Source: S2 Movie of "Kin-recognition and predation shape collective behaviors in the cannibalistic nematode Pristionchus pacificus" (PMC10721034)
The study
P. pacificus is an omnivorous nematode that can attack and kill larvae of other nematodes, including other strains of its own species, but spares its own progeny and close relatives. The authors use wild strains from a high-altitude site on La Reunion Island that gather in groups (aggregates) under laboratory conditions. They mix strains of differing relatedness on agar plates with E. coli OP50 and examine how they group.

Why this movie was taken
It is a close view of live adults of two distantly related wild strains. The top-most animal is RSB001; the aggregate below it is RSA075. Single panel, greyscale transmitted-light view; no fluorescent marker or colour separates the strains, so they are told apart by position at the start. No clock or scale bar is visible in the frames supplied, and frame interval and magnification are not stated.

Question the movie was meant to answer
How do the RSB001 adult and the RSA075 animals behave towards one another when they are close together, and does the group change?

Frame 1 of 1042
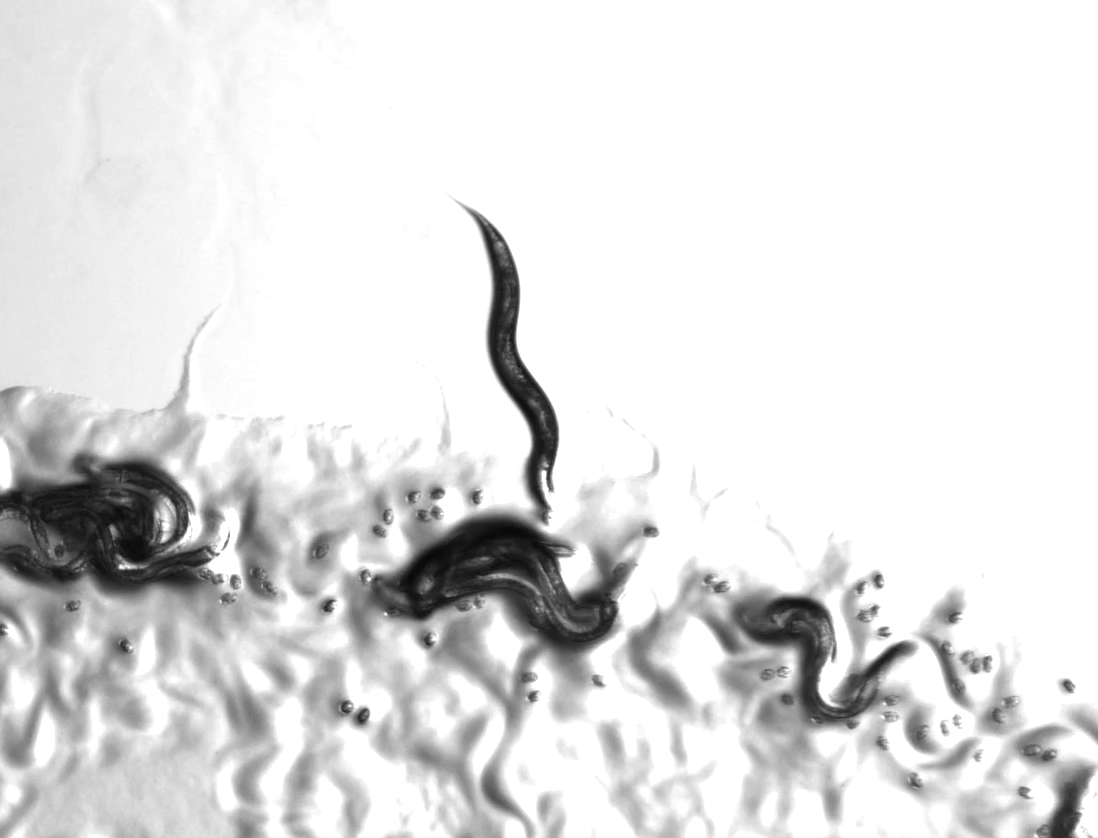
Adult *Pristionchus* here are gathered in what looks like an *E. coli* lawn, the churned, track-marked region whose border crosses the field. Eggs lie scattered among the animals, so at least some have been laying here; feeding itself is not resolved. Each worm crawls by passing dorsoventral bends along its body-wall muscle, and samples its surroundings with sensory endings concentrated at the nose. A toothed mouth lets this species graze bacteria or bite other nematodes. RSB001 is itself a social strain: in earlier work it clumped and collected at lawn borders, behaviour that depends on oxygen level and lowers exposure to it, because crowded worms and thick bacterial edges consume oxygen (PMC5730589). Oxygen may therefore draw these animals to the border too, but this view cannot test that.

The movie probes whether a distantly related neighbour is tolerated, avoided or attacked, and whether its presence changes the group. At the start, the RSA075 adults directly below RSB001 are bundled, several bodies lying flank to flank and sharing the same curves; other clumps sit along the border. RSB001 is alone, mostly outside the lawn. Its finely tapered tail points away and its blunter, clearer end, probably the head, lies almost at the bundle, within reach of touch or short-range chemical cues. Contact is not certain, and a single frame shows neither biting nor withdrawal.

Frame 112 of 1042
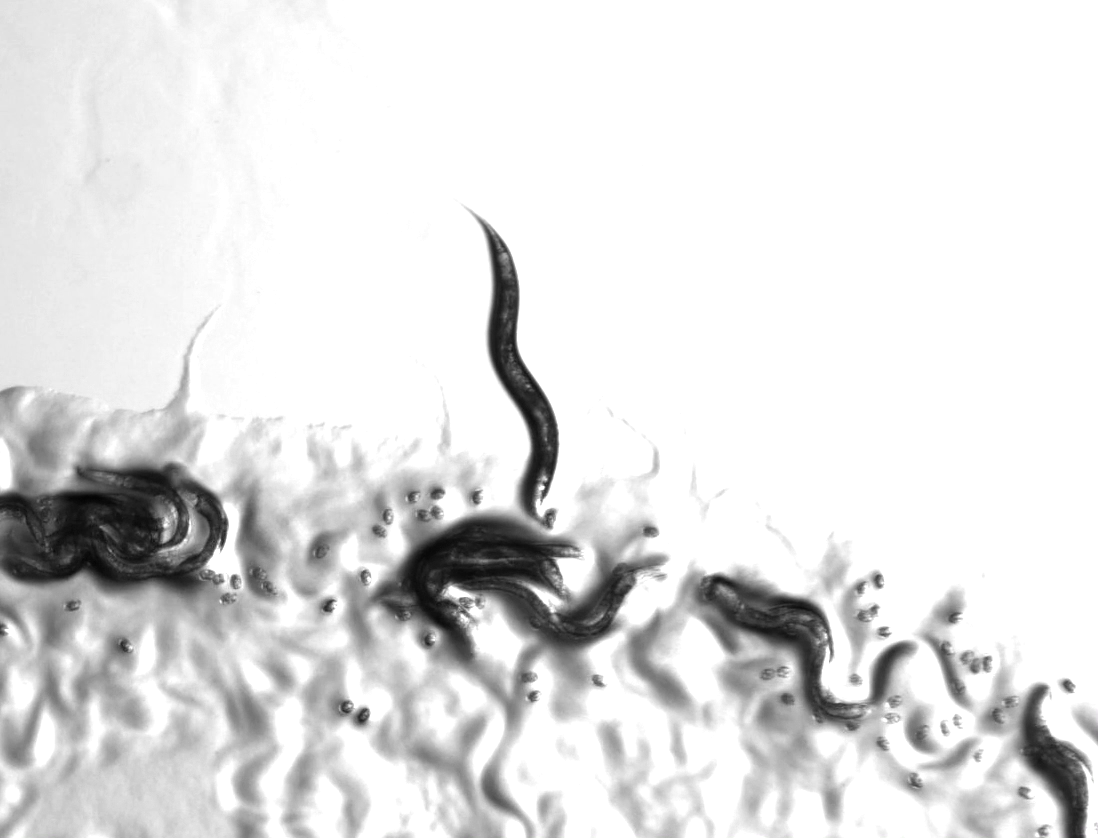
RSB001 stays at the edge of the RSA075 group and probes with its head while the rest of its body barely moves. Its tail draws in only slightly, and its head end swings back and forth several times across a small egg-like body, finishing beside it and almost at the nearest RSA075 flank. In nematodes, head and neck muscles can bend independently of the trunk, allowing an animal to sample touch and chemicals without crawling. No bite or recoil is visible.

The RSA075 bundle loosens but does not scatter. One body end slides back from the curve shared with its neighbour, while another emerges on the bundle's opposite side, probably the same worm slipping along its companions. A worm in the next clump extends toward the group. Other clumps also shift, so the loosening cannot be pinned on RSB001.

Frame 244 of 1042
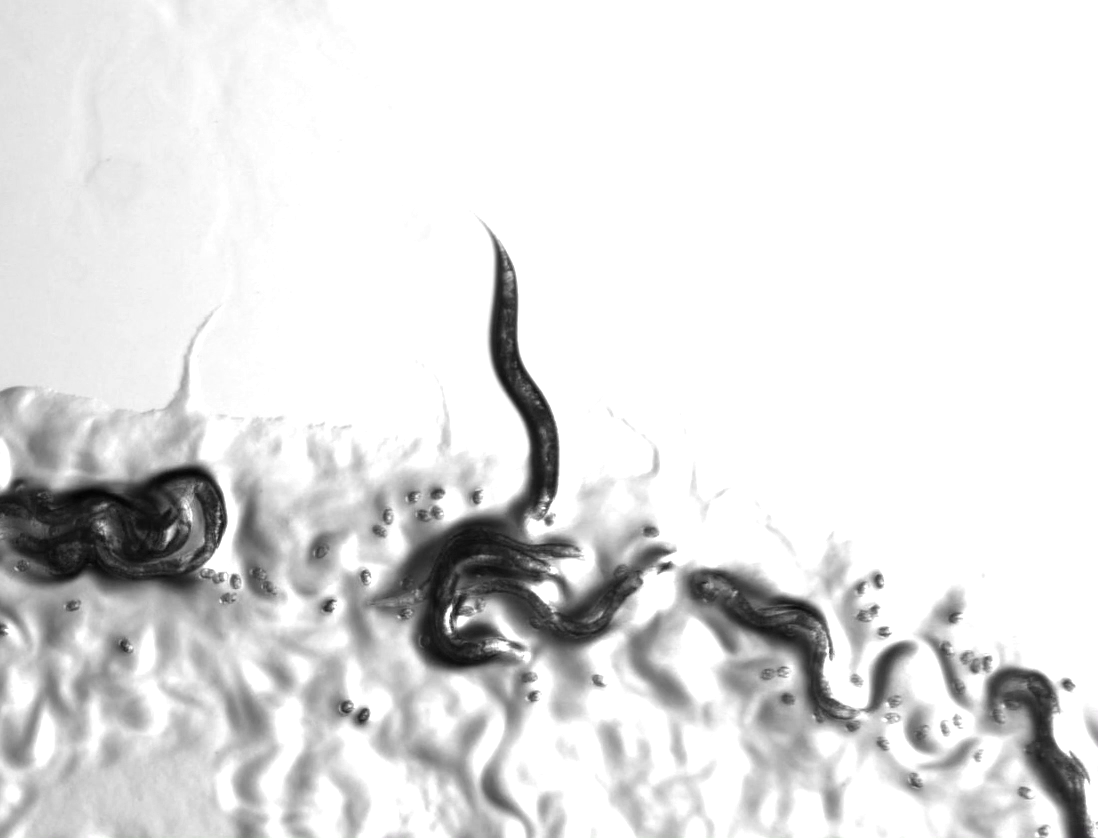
The RSA075 group is rearranging from within rather than breaking up. The worm end emerging on the side away from RSB001 lengthens steadily, then hooks back under its companions, so the animal makes a tight turn while much of the bundle stays flank to flank. This end leads the movement and is probably a head; bending it back keeps the worm against its neighbours, which would prolong touch and exposure to their chemical cues. Neighbouring clumps behave similarly: in one, a body end pushes out and then folds around the outside. Such turning is therefore not specifically a response to RSB001.

RSB001 meanwhile crawls forward slowly, its tail drawing in by roughly 5% of its body length, and keeps swinging its neck. This carries its clear head past the egg to the edge of the bundle, while the dark front of its trunk comes up toward the egg. A film of fluid spans the narrow gap, so true body contact remains uncertain. RSB001 neither visibly bites nor retreats, and no RSA075 animal turns on it. Advancing to within touching distance, it has not yet triggered attack or dispersal.

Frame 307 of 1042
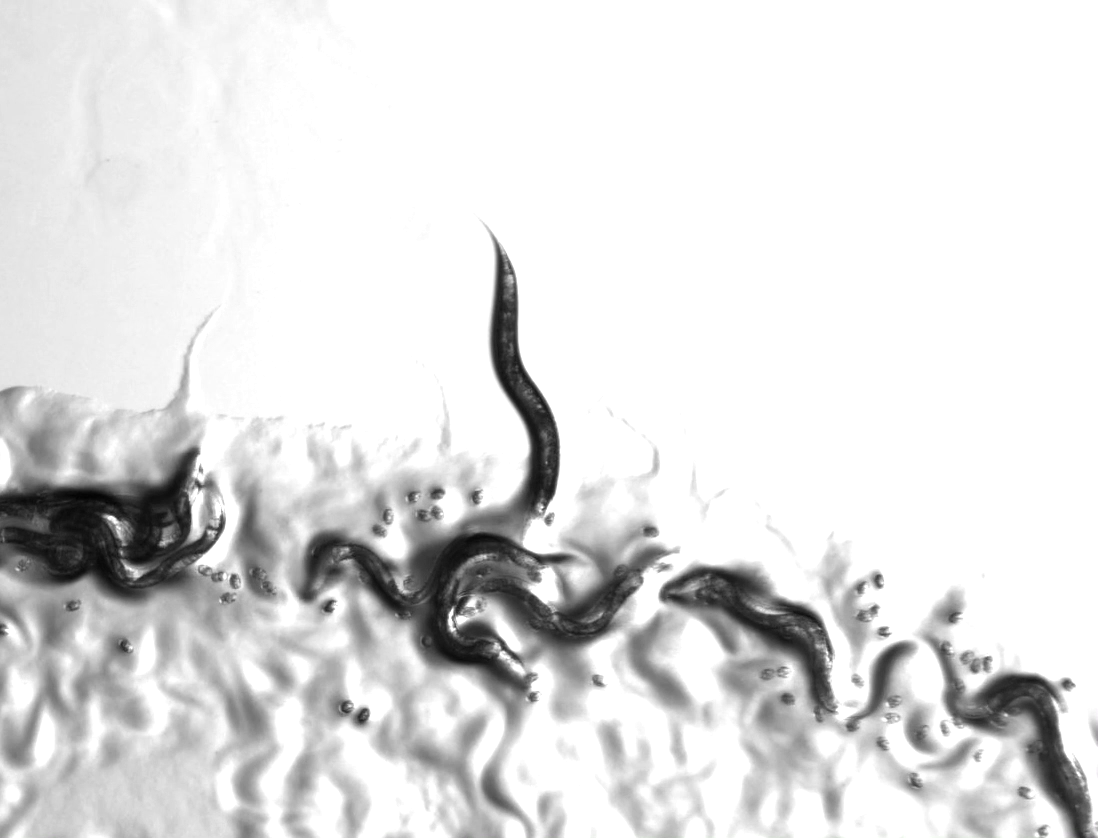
One RSA075 adult is now crawling out of the group, so the bundle has moved from internal reshuffling to partial separation. A pale, tapered end beside the bundle first curls, then advances along the lawn border, drawing out roughly a third or more of the body in an S-shaped wave. Alternating dorsal and ventral muscle contraction probably drives it. A body end draws in meanwhile from beneath RSB001's nose, perhaps the same worm's trailing tail, which would make this head-first crawling. Its rear still lies along its companions. The worm that had hooked beneath the group straightens outward, loosening it further.

RSB001 edges forward a last little way and then stops altogether, trunk and neck. Its pale head and neck now stretch beyond the egg and reach, or nearly reach, an RSA075 flank. Nose contact can start biting in this species (PMC12867699), but no strike or pursuit is visible. The exit leads away from RSB001 and begins as its nose arrives, so avoidance of touch, chemicals or an unresolved bite is possible. Yet a neighbouring clump also opens as a worm end pushes out, and another clump's end creeps toward the group. Ordinary turnover therefore remains plausible.

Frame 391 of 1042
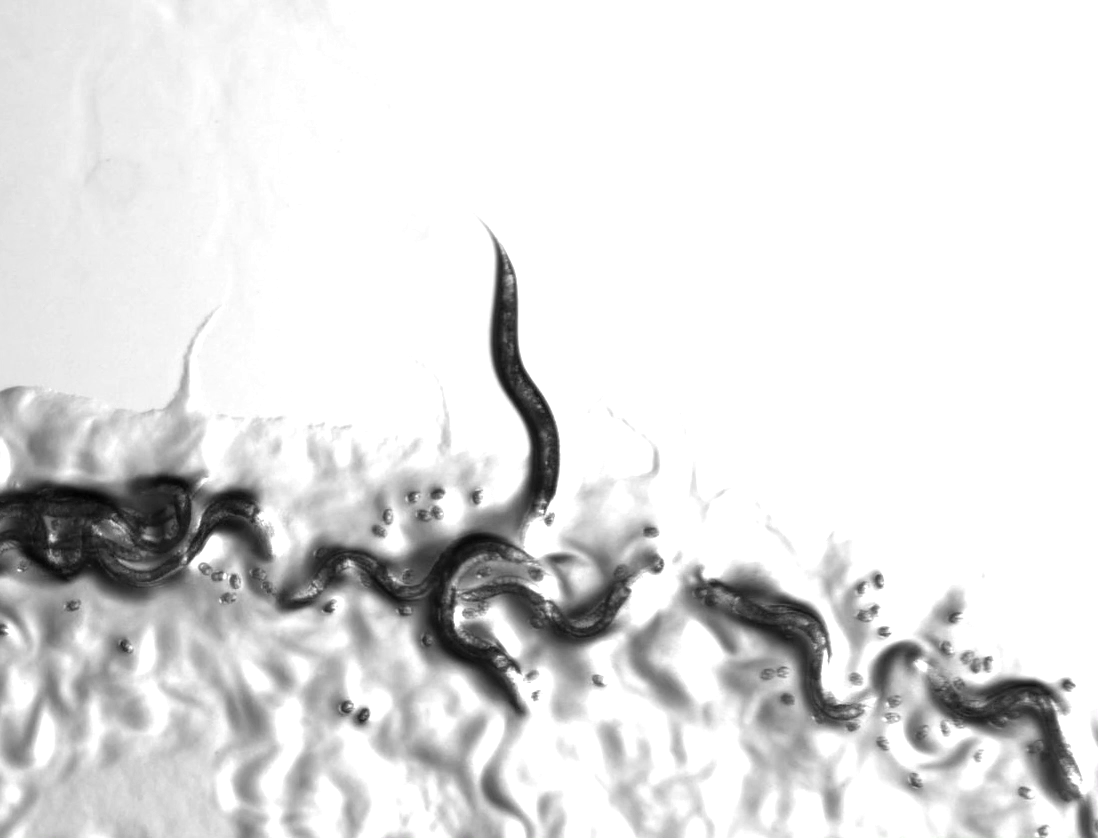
The RSA075 group stays partly open, but the departure has slowed. The outgoing worm creeps a little further along the border and then stalls with its tip near some scattered eggs, its rear still against its companions, so calling it an exit was premature. This could be head-first probing between bouts of crawling. On the group's inner side, another body end slides deeper into the lawn as its curve opens.

The largest movements come from neighbouring clumps. On one side, a worm pushes out of its clump, arches over and bends down, nearly reaching the stalled RSA075 tip. On the other, the clump whose end had crept toward the group now draws back while its far end extends, as if sliding away along its own length. A touch-evoked reversal is possible, but no contact is resolved.

RSB001 holds still, its neck stretched past the egg and its nose at the edge of the bundle. The RSA075 worm lying just below does not move off, so this nearness alone does not dislodge it. The reshuffling continues without visible attack or pursuit, which favours ordinary turnover, though chemical signalling cannot be excluded.

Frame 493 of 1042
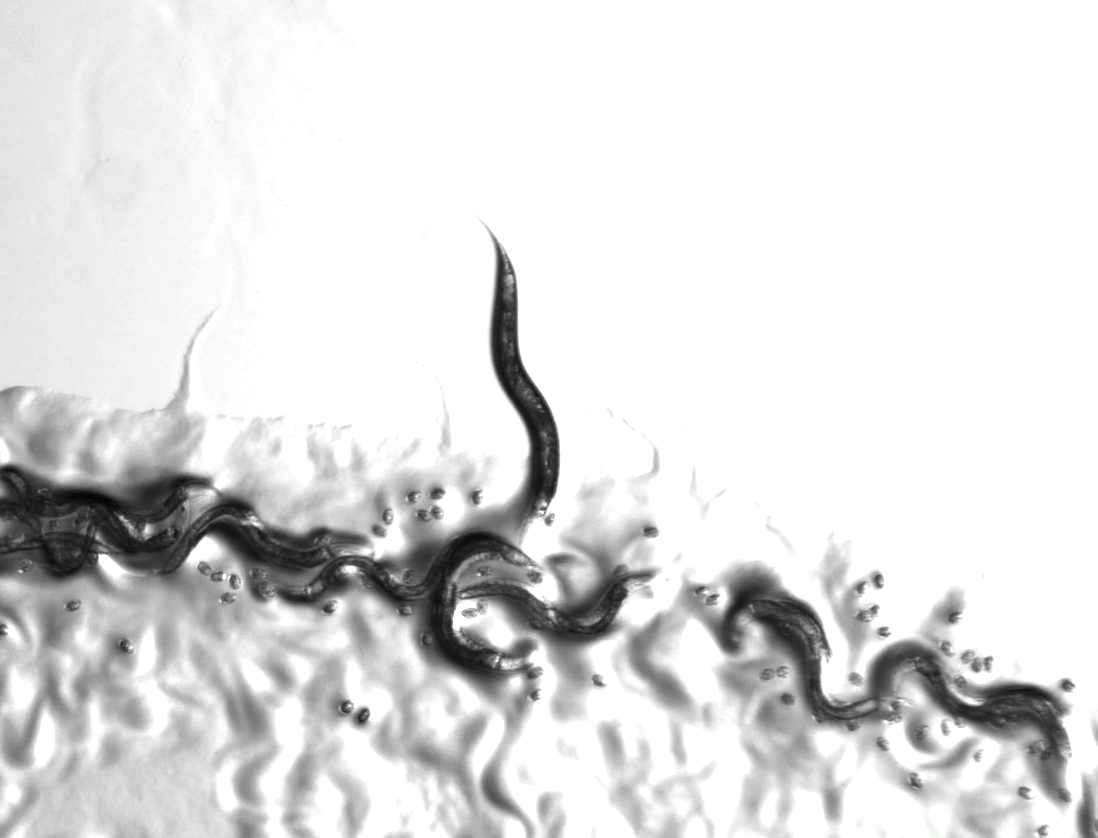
The outgoing RSA075 worm is becoming a bridge between groups rather than a deserter. An adult from the neighbouring clump crawls head-first, by its appearance, along the lawn border. It dips toward the outstretched RSA075 tip, then slides past it and settles along that worm's bends. What looks like a second body follows alongside, its tip ending just short of the main bundle. The RSA075 worm neither recoils nor strikes, and noses only a little further among the eggs. Touch and surface chemicals may hold such neighbours together, although a shared preference for the border, or easy travel along an existing track or fluid film, could also align them. The newcomer's strain is unknown, so this does not show tolerance between strains.

The bundle's inner end curls back toward its companions, reversing its earlier opening. On the far side, the next clump's near end bends away while its far end nearly meets another worm. RSB001 remains still with its nose at the bundle's edge, so the regrouping needs no visible action from it.

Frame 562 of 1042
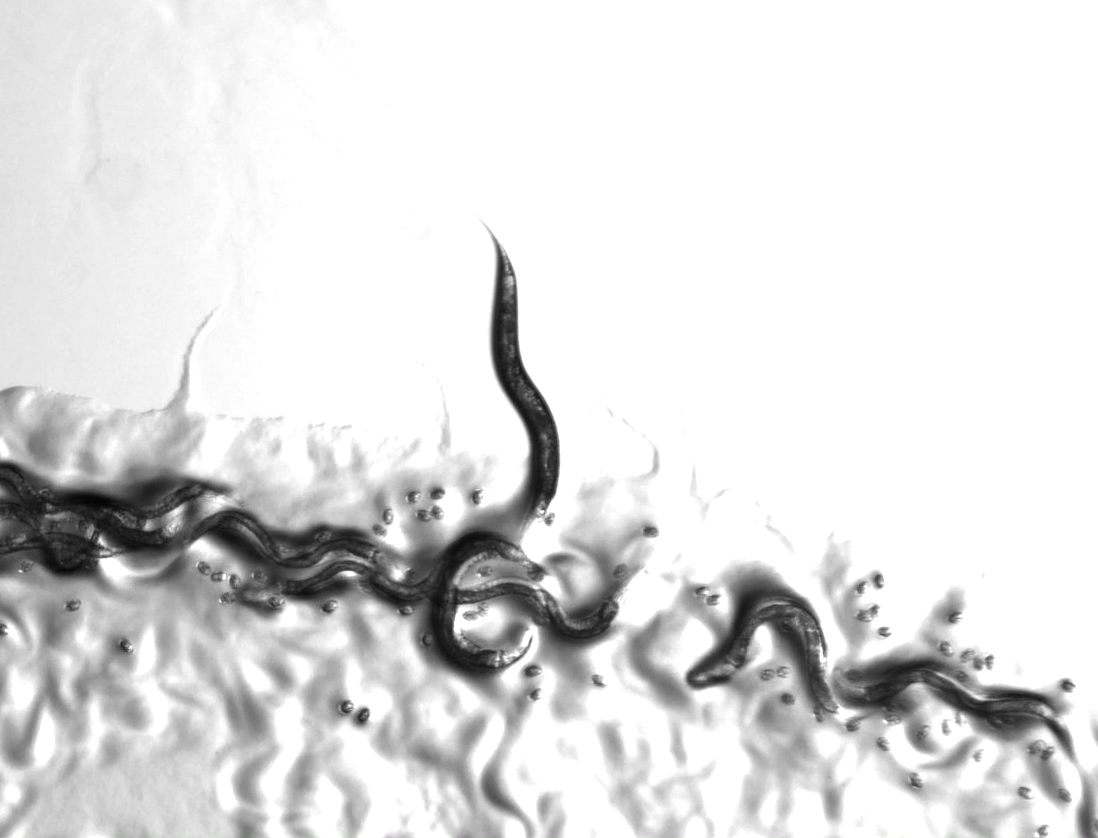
The link between the RSA075 group and its neighbour is tightening. The newcomer keeps sliding along the outstretched RSA075 worm until its tip reaches, or nearly reaches, the main bundle, and the two bodies now share bends over much of that stretch. Matching bends save space and could prolong touch, though a shared fluid film or track would also guide them together. Meanwhile, the bundle's thin opposite end draws in and its inner end curls farther round, so the original group stays compact.

The clump on the other side reverses its earlier movement: its near end pushes deeper into the lawn and somewhat toward RSA075 while its far end withdraws, as expected of crawling along the body axis. A worm behind it stretches into the space left, keeping the two close. This could be following or independent movement along the border.

RSB001 remains still, its nose at or nearly at the RSA075 worm below it. Lasting immobility could be resting, feeding, prolonged contact or restraint by the surrounding fluid; it shows no visible attack and no flank-to-flank joining.

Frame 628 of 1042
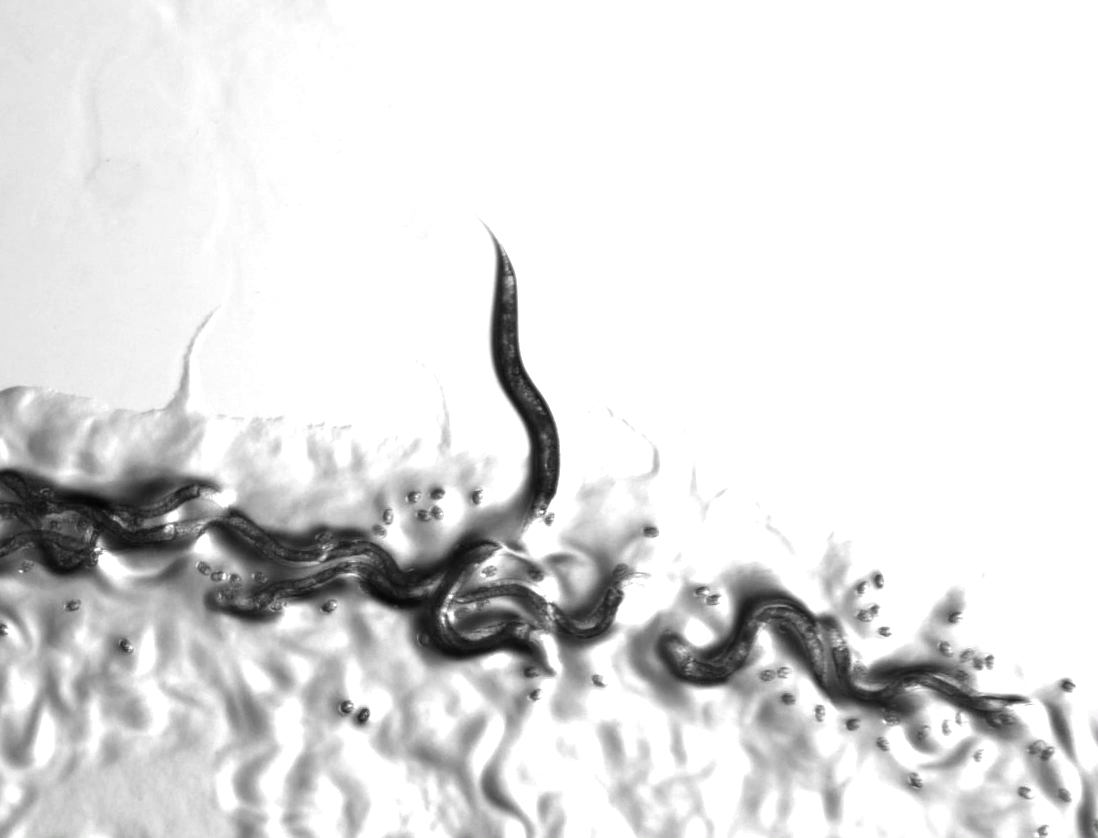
The RSA075 group is being reworked by worms sliding along one another, and its outstretched member is moving again. That worm's tip pushes farther among the eggs, and its neighbour from the next clump now lies closely along it where they enter the bundle, so this advance has not broken the link.

The inner end first curls tightly toward its companions, presses alongside one, then uncurls outward beneath it. Such a bend reversal fits head-first exploration, and the end's clear front with a band behind it, probably the base of the pharynx, supports calling it a head. As it pushes out, the body lying beneath RSB001's nose narrows and draws back around the bend, so these are probably the head and rear of one worm crawling forward. On the opposite side, the nearest clump's leading worm extends toward RSA075, then turns its tip aside before reaching the bundle, while the worm behind slides up along its flank. That narrows the gap, but following and shared border-seeking remain indistinguishable.

RSB001 stays still with its nose where that rear has been lying. The rear leaves smoothly, without abrupt recoil or a visible bite, so leaving by ordinary crawling fits better than a flinch, although gentle touch could still have prompted it.

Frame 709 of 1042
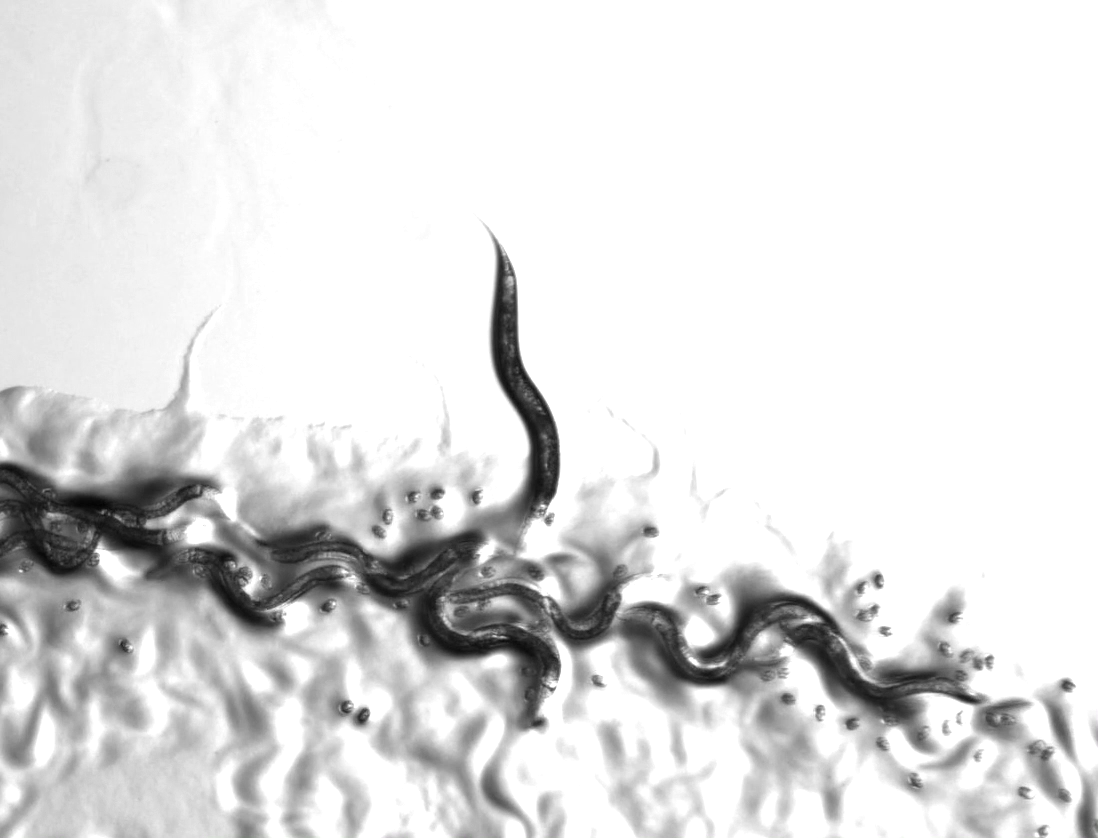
The RSA075 group is exchanging members and closing ranks with its neighbours. The newcomer from the adjoining clump has gone from bridging to transferring: its front slides on through the bundle and emerges on the side facing RSB001, while its thin rear pulls free of its old clump. Its tip ends a short way from RSB001's nose, apparently without touching. Going the other way, the outstretched RSA075 worm hooks up around the eggs toward the vacated clump.

The inner end pushes deeper into the lawn while the body arch near RSB001 slips away around the bend, which suggests one worm crawling forward along its own length. On the opposite side, the leading clump worm now straightens its approach until it nearly meets an RSA075 end, its rear drawing in behind; the previous note's turning aside was only a pause.

RSB001 stays motionless, and nobody recoils or bites. Attraction to other worms probably contributes, but border-following could produce the same convergence.

